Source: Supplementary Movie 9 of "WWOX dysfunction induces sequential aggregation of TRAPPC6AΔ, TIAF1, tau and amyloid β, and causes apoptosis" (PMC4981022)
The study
The authors express fluorescently tagged TRAPPC6AΔ (TPC6AΔ, a form of TRAPPC6A with a 14-amino-acid internal deletion near the N terminus) in cultured cells, alone or with WWOX, and use time-lapse microscopy to follow how the proteins behave after stimuli such as TGF-β.

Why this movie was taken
It is most likely the TGF-β2 test, a companion to the TGF-β1 movies. COS7 cells (monkey kidney fibroblasts) transiently expressing EYFP-TPC6AΔ were treated with TGF-β2 (5 ng/ml). Green is taken to be the EYFP tag, so it shows where TPC6AΔ is; no other marker is evident. Single panel, wide-field fluorescence. The printed clock appears to be minutes:seconds and runs from about 0 to 1320 min (22 h); 45 frames imply about 30 min per frame. Scale bar 0.02 mm (20 µm). Unsure: the paper's movie numbering is inconsistent, and one passage links this number to treatment with CCCP, a mitochondrial toxin. The exact time of TGF-β2 addition is not stated.

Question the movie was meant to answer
Does the distribution or appearance of tagged TPC6AΔ in the cell change over time under TGF-β2, and if so, when and where?

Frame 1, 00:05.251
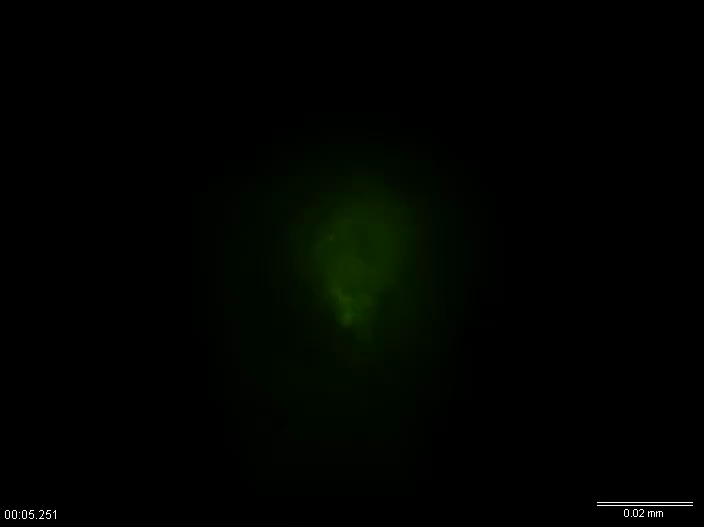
The system is a COS7 fibroblast making EYFP-tagged TPC6AΔ, so the fluorescence shows where that protein sits. TRAPPC6A is normally a subunit of TRAPP, a complex that helps tether ER-derived vesicles at the Golgi and activates Rab GTPases to prepare them for fusion. TPC6AΔ lacks 14 residues near its N terminus and is prone to aggregate: in other COS7 cells EYFP-TPC6AΔ aggregated mostly when WWOX was knocked down, and in under 10% of control-transfected cells (PMC4414138). TGF-β2, the probable stimulus, acts through surface receptor kinases, with betaglycan helping it bind, and signals to Smads and other pathways. The experiment asks whether this signalling redistributes TPC6AΔ over many hours.

At the start the cell is well spread, roughly 55–60 µm across and about 70 µm long, but its outer cytoplasm is so thin or poor in TPC6AΔ that it barely shows. Most of the visible protein is a diffuse haze over a rounded central region about 20 µm wide, probably the nucleus and the thick cytoplasm around it. A smaller pool is concentrated in a grainy patch at one edge of this region, perhaps Golgi or vesicle-associated protein or small aggregates; without an organelle marker these cannot be told apart. The nucleus has no clear outline, and out-of-focus light in wide field prevents any judgement of whether TPC6AΔ is inside it. This is the baseline for later comparison, though TGF-β2 may already be present.

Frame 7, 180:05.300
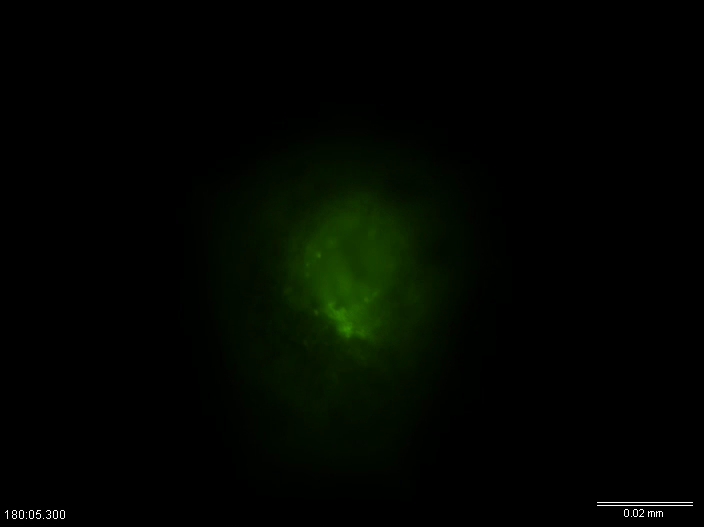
The cell is accumulating EYFP-TPC6AΔ, most likely because the transfected plasmid is still being expressed and new EYFP is maturing. The diffuse and grainy pools both brighten over three hours, the summed fluorescence rising about 1.8-fold with no sudden step. TGF-β2 could add to this by changing synthesis or turnover, but the rise alone cannot show that.

The grainy patch stays in place and becomes a bright, irregular cluster, while a few distinct puncta become visible around the rounded central region, clearest from about 90 min. A compact cluster beside the nucleus would fit Golgi-associated TPC6AΔ, with puncta as vesicles; protein gathering into aggregates near the centrosome is an alternative. Overexpression alone could matter too: in A549 cells transfected TRAPPC6AΔ collected around the nucleus although the endogenous protein was diffuse (PMC5165196). Some puncta may simply have risen above background or come into focus.

The outer cytoplasm also brightens and shows more plainly, but its faintest margins hardly move. The cell therefore stays spread while it fills with TPC6AΔ.

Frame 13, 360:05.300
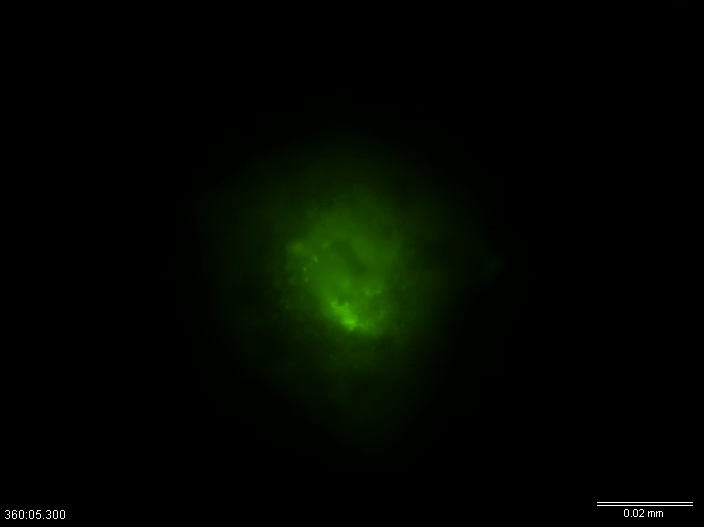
The cell keeps accumulating TPC6AΔ, but it holds the protein in the same places. Both the diffuse pool and the juxtanuclear cluster brighten slowly and without a jump, which fits continued plasmid expression better than a rapid TGF-β2-triggered relocation, although slower turnover could contribute.

The cluster spreads slightly along the nuclear edge yet stays anchored for three hours. A few puncta on the flank and a short bright element beside the cluster also persist from frame to frame. Single carriers usually cross a cell in minutes, so these are probably long-lived compartments or small aggregates, though successive vesicles at one site could look the same. A broader bright patch joins the flank from about 330 min.

A dim, elongated area persists inside the central region, perhaps a nucleolus or a thin zone that excludes TPC6AΔ. The faint outer cytoplasm narrows on the cluster side, suggesting that the cell is modestly retracting or changing shape; thicker cytoplasm would itself add some central brightness.

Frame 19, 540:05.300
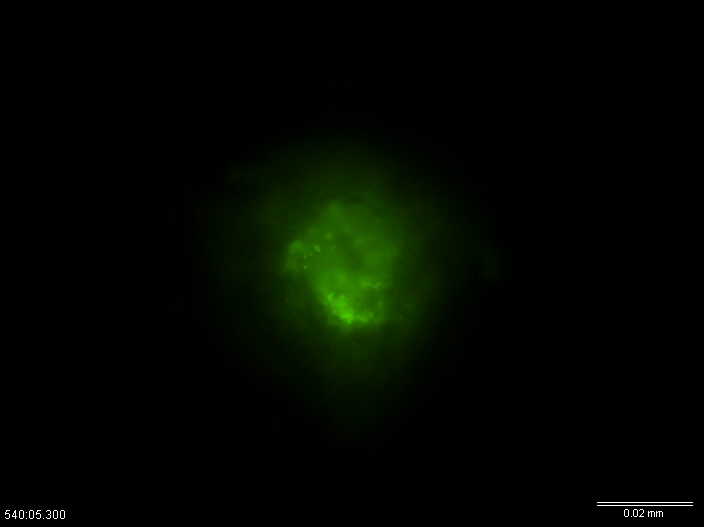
The cell still holds TPC6AΔ in its established compartments, but more of it now sits in the structured pool beside the nucleus. The juxtanuclear cluster gradually fills out into a curved, granular band whose far end reaches up toward the short bright element, so the two partly enclose a dimmer pocket. A Golgi ribbon gaining TPC6AΔ could look like this, as could membranes or aggregates packed around a vacuole.

The flank puncta keep nearly the same arrangement while some become brighter, most clearly from about 480 min, and the neighbouring patch becomes more compact and distinct. This slow growth in place strengthens the case for long-lived compartments or small aggregates over passing carriers. The diffuse pool rises only slightly, so continued synthesis may now be feeding these sites; slight refocusing could also sharpen them. The outer cytoplasm fades a little at its tapered end, consistent with modest retraction. No abrupt, TGF-β2-like redistribution is evident.

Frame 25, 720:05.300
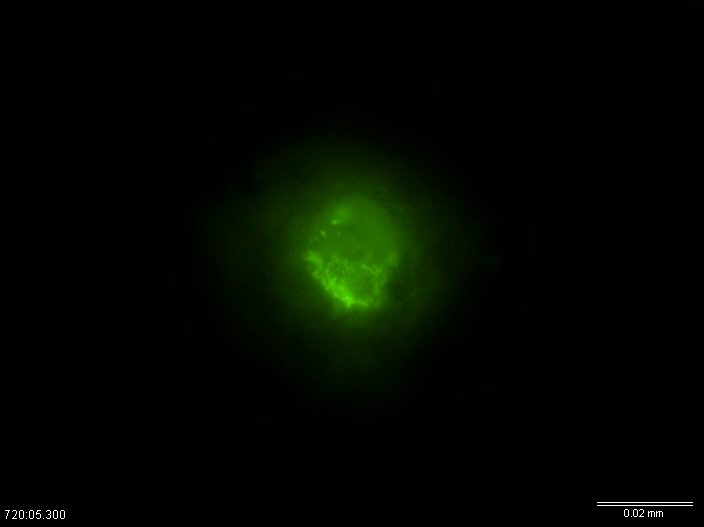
The cell is drawing its structured TPC6AΔ into one compact juxtanuclear domain. The flank patch, separate until about 600 min, condenses and closes from about 14 to 10 µm from the cluster's bright core, joining it between about 630 and 690 min. On the opposite flank a second, hazier patch brightens from about 600 min, and the cluster comes to abut it by about 720 min. Together they form a granular mesh capping one side of a smoother, rounded area, probably the nucleus. Microtubule motors gathering Golgi or endosomal membranes toward the centrosome could do this, as could aggregates collecting into an aggresome-like mass. The mesh favours membranes slightly, but sharper focus may exaggerate it.

The puncta do not join. They and the bright core move about 3–3.5 µm in the same direction, keeping their spacing, so the perinuclear contents are probably being carried together. Over the same interval the margin beyond the cluster retracts about 6 µm toward the nucleus, so contraction of the cell is a likely cause of this shared movement, and may help bring the patches and cluster together.

This is the clearest redistribution so far, but it takes hours and starts late; any TGF-β2 effect would probably be indirect, and cell stress is an alternative.

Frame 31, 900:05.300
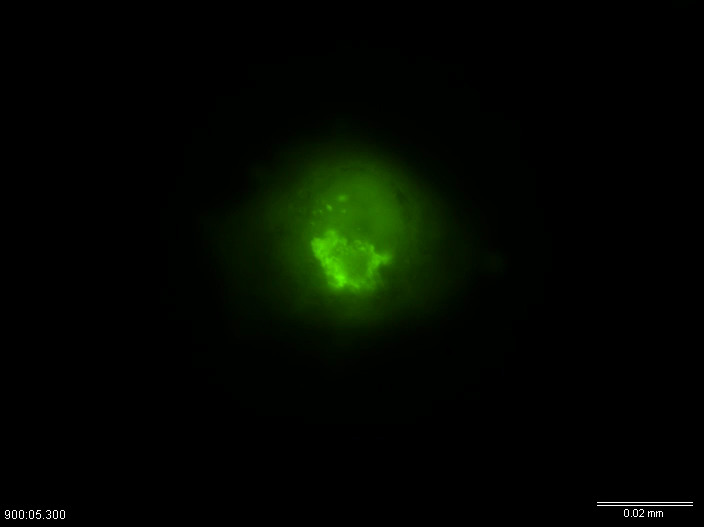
The cell brings another TPC6AΔ-rich structure into the juxtanuclear domain. A hazy patch near the far side of the presumed nucleus becomes distinct, crosses past the row of puncta from about 780 min, touches the cluster near 840 min and is absorbed by 870 min. Covering about 6 µm in two hours, it moves far slower than a single motor-driven carrier; a larger membrane body or aggregate, gathered intermittently along microtubules toward the centrosome, is more likely. The patch on the other flank becomes a short granular arm of the domain.

The receiving domain becomes denser and brighter by 900 min, though it still rings a dimmer pocket. That dense packing makes an aggresome-like mass as plausible as Golgi or endosomal membrane, so it weakens the earlier slight preference for membranes.

Meanwhile the cell loses most of its tapered cytoplasm: the margin beyond the domain retracts about 9 µm in three hours, the fastest sustained withdrawal so far, and the cell becomes rounder. Puncta and cluster shift 4–5 µm together in the same direction, largely keeping their spacing, so contraction rather than separate transport probably explains much of this shared movement. The gradual course still does not identify TGF-β2 as the cause.

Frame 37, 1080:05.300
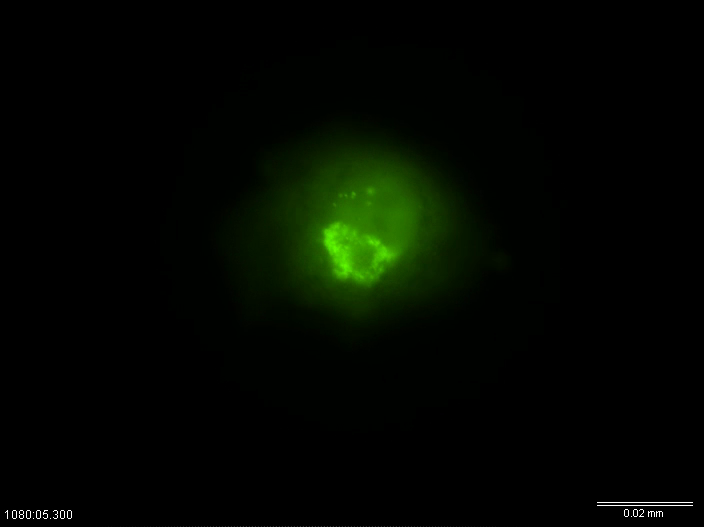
The cell stops visibly bringing in large TPC6AΔ bodies and consolidates those it has already gathered. The juxtanuclear domain tightens slightly: its protruding arm shortens, mostly after about 990 min, leaving a more continuous granular rim around the dimmer pocket. A persistent hollow argues against one solid clump, but does not tell Golgi or endosomal membranes from aggregates packed around the centrosome or a vacuole. In COS7 cells overexpressed caveolin-1-GFP formed a Golgi-like perinuclear mass that proved to be an aggresome (PMC5144149). Clustered mitochondria are also possible, since TPC6AΔ has been reported to collect on them (PMC4650446).

The puncta survive as the same small group, but their row swings by roughly 20–30° and moves about 5–6 µm, twice as far as the domain, which itself tilts by about 10° the same way. Contraction alone does not explain this; the nucleus is probably turning or sliding with puncta attached to it or its surroundings and the domain partly following, as motor forces can cause in other fibroblasts.

The diffuse pool barely changes, so synthesis and turnover may be nearing balance. Nothing here resembles an acute TGF-β2 response or cell death.

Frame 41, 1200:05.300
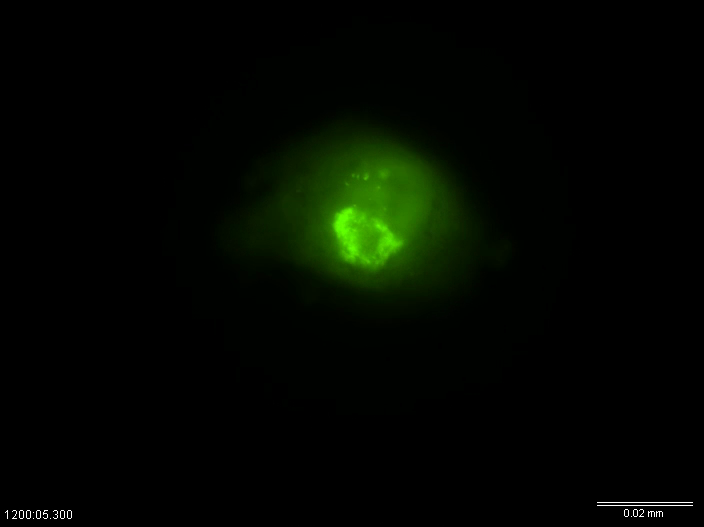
The cell withdraws cytoplasm from the side beside the juxtanuclear domain, and its interior moves inward with the retreating margin, away from that side. A faint point of cytoplasm there persists until 1170 min, then is gone by 1200, leaving a smoother, sharper edge and a clearer taper on one flank. Loss of an adhesion followed by actomyosin contraction could produce this; a change in focus may sharpen the edge but would not move the contents.

The cluster and puncta drift together from about 1110 min and move farthest in the last half hour, about 4–5 µm in all. They largely keep their spacing and order, so contraction or whole-cell movement explains this shift better than separate transport or the nuclear turning suspected earlier. The opposite edge advances only about 1–2 µm, so the cell is mainly compacting.

The TPC6AΔ-rich rim tightens only slightly around its dimmer pocket, and a few faint specks between it and the puncta may be newly in focus. TPC6AΔ is thus carried with the cell rather than relocated. TGF-β2 can alter adhesion and contractility in other cells, but one late retraction cannot be attributed to it.

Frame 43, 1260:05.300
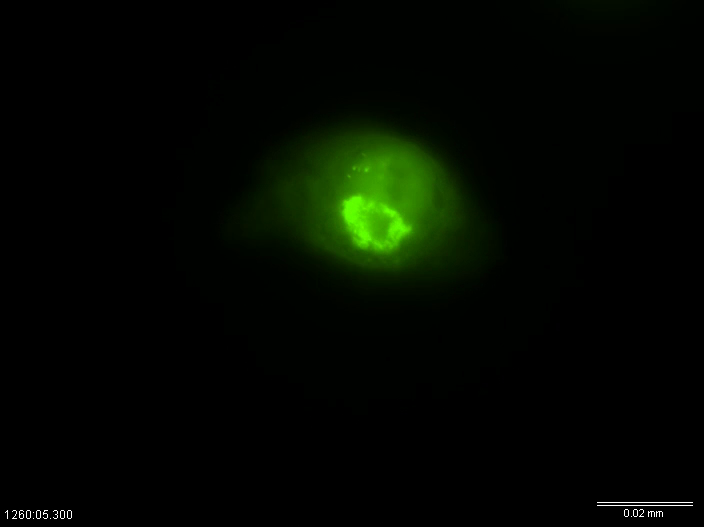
The cell keeps pulling in the side beside the juxtanuclear domain, and most of this happens in the first half hour. That edge retracts about 3 µm and a faint cytoplasmic tip on one flank is lost, while the opposite edge hardly moves. The cell is thus compacting rather than migrating as a whole, probably by actomyosin contraction after adhesions weaken.

The TPC6AΔ-rich domain travels inward with the edge by 3–4 µm, but the puncta move only about half as far. The gap between them narrows slightly, so they are not rigidly linked. The domain looks brighter and denser at one end, although its brightest parts now saturate. Its dimmer pocket persists, so it stays a hollow structure, whether of membranes or packed aggregates. Thicker cytoplasm could add to the brightening.

The specks between domain and puncta are gone, as expected for transient carriers or structures leaving focus. No new TPC6AΔ redistribution or clear TGF-β2 effect appears.

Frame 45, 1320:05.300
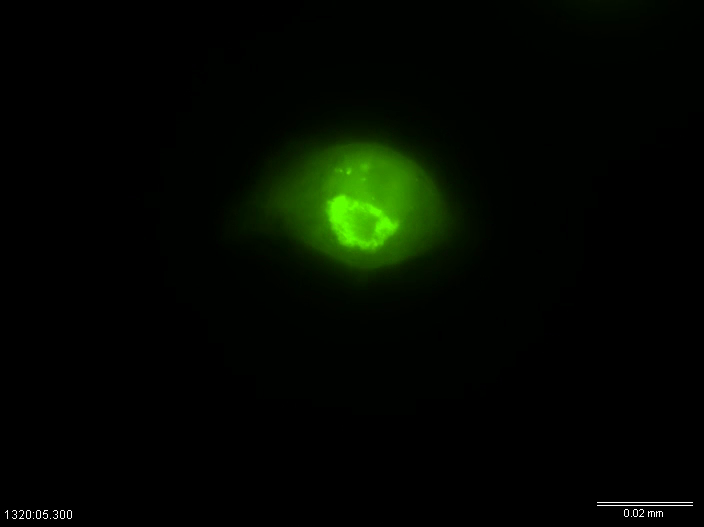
The cell goes on rounding, but it now pulls in different margins, mostly in the last half hour. The puncta-side edge, which hardly moved before, comes in about 3 µm, and the faint flank opposite the remaining tapered tail withdraws, while the edge beside the TPC6AΔ-rich domain stays nearly still. Domain and puncta shift together about 3 µm toward the tail, as if the cell contracts toward an adhesion still holding there.

The domain keeps its ring shape and dimmer pocket, so it behaves as one cohesive structure. The puncta row levels slightly and a few neighbouring spots appear, perhaps by refocusing. Diffuse TPC6AΔ looks brighter and more even, probably because the cytoplasm is thicker.

Over 22 h, this cell accumulates TPC6AΔ, mostly in the first 9 h, and gathers it into a juxtanuclear ring, mainly between about 600 and 900 min. It contracts over the same period, retracting from about 200–300 min and fastest over hours at 720–900 min, so that its footprint roughly halves; gathering and contraction overlap rather than follow one another. Without an untreated control or organelle marker, TGF-β2 cannot be separated from overexpression or stress, nor Golgi membrane from aggregates.

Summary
TRAPPC6A normally belongs to TRAPP, which helps tether vesicles at the Golgi. Here a COS7 cell makes EYFP-tagged TPC6AΔ and holds it in a diffuse pool, a juxtanuclear cluster and small puncta. From 0 to about 360 min all pools brighten gradually, about 2.3-fold in total, without relocating, which fits continued plasmid expression and EYFP maturation; the total levels off by about 540 min. By then the cluster has grown into a granular band. The main reorganisation comes at about 600–900 min, when two separate TPC6AΔ-rich bodies move in over hours and join the cluster, and a third patch on its other flank is incorporated, probably gathered along microtubules. From 900 to 1080 min the cluster tightens into a rim around a dimmer pocket, and this ring persists to 1320 min. The cell retracts during most of this time, not only afterwards: its margin beyond the cluster starts to withdraw at about 200–300 min, retreats fastest over hours at 720–900 min, and moves more than 30 µm in all. The footprint roughly halves, and the cell becomes compact with one tapered tail. Cluster and puncta are carried some 20 µm the same way, with some turning near 1000 min. Actomyosin contraction after loss of adhesion is a probable cause. The cell is still intact at the end.

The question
Partly. Tagged TPC6AΔ clearly changes: a faint haze and grainy patch at 0 min become a brighter cluster with puncta by 360 min, a dense juxtanuclear mesh by 900 min, and a compact ring at 1200 and 1320 min. The gathering occurs mainly between about 600 and 900 min; much of the movement, early and late, reflects the cell changing shape. The movie does not show that TGF-β2 causes this. It follows one cell, with no untreated control, known addition time or organelle marker, and the treatment itself is uncertain. The slow course argues against a lasting rapid relocation but allows an indirect effect, overexpression or stress. Shuttling between nucleoli and mitochondria in 40–60 min, reported for TPC6A and TPC6AΔ under TGF-β1 in Wwox-knockout fibroblasts (PMC4650446), would be poorly sampled at 30 min per frame. Membrane association and aggregation also remain unresolved.

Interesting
First, TPC6AΔ forms a ring whose dimmer pocket persists from about 540 min. It could be Golgi or endosomal membrane around the centrosomal region or a vacuole, clustered mitochondria, or packed aggregates. Overexpressed TRAPPC6AΔ also collects around the nucleus in A549 cells (PMC5165196), and a Golgi-like mass of caveolin-1-GFP in COS7 proved to be an aggresome (PMC5144149). I moderately trust the hollow shape, but not its identity. Confocal imaging with GM130, pericentrin, LAMP1, a mitochondrial marker and vimentin, plus photobleaching of the ring, would help separate these.

Second, a few puncta stay outside the ring while larger bodies merge with it. They may be a distinct long-lived compartment or small aggregates attached near the nucleus. Confidence is moderate that the group persists, low that each punctum does. Faster three-dimensional tracking with endosome and lysosome markers, with and without nocodazole, would test this.

Third, the cell retracts while TPC6AΔ gathers, and both are prominent at 720–900 min. Contraction, toxicity or phototoxicity could drive both, or the two could be unrelated. I am confident of the retraction, but not of any link. Compare EYFP-only, untreated and non-illuminated cells, and add a ROCK inhibitor to test whether gathering requires contraction.

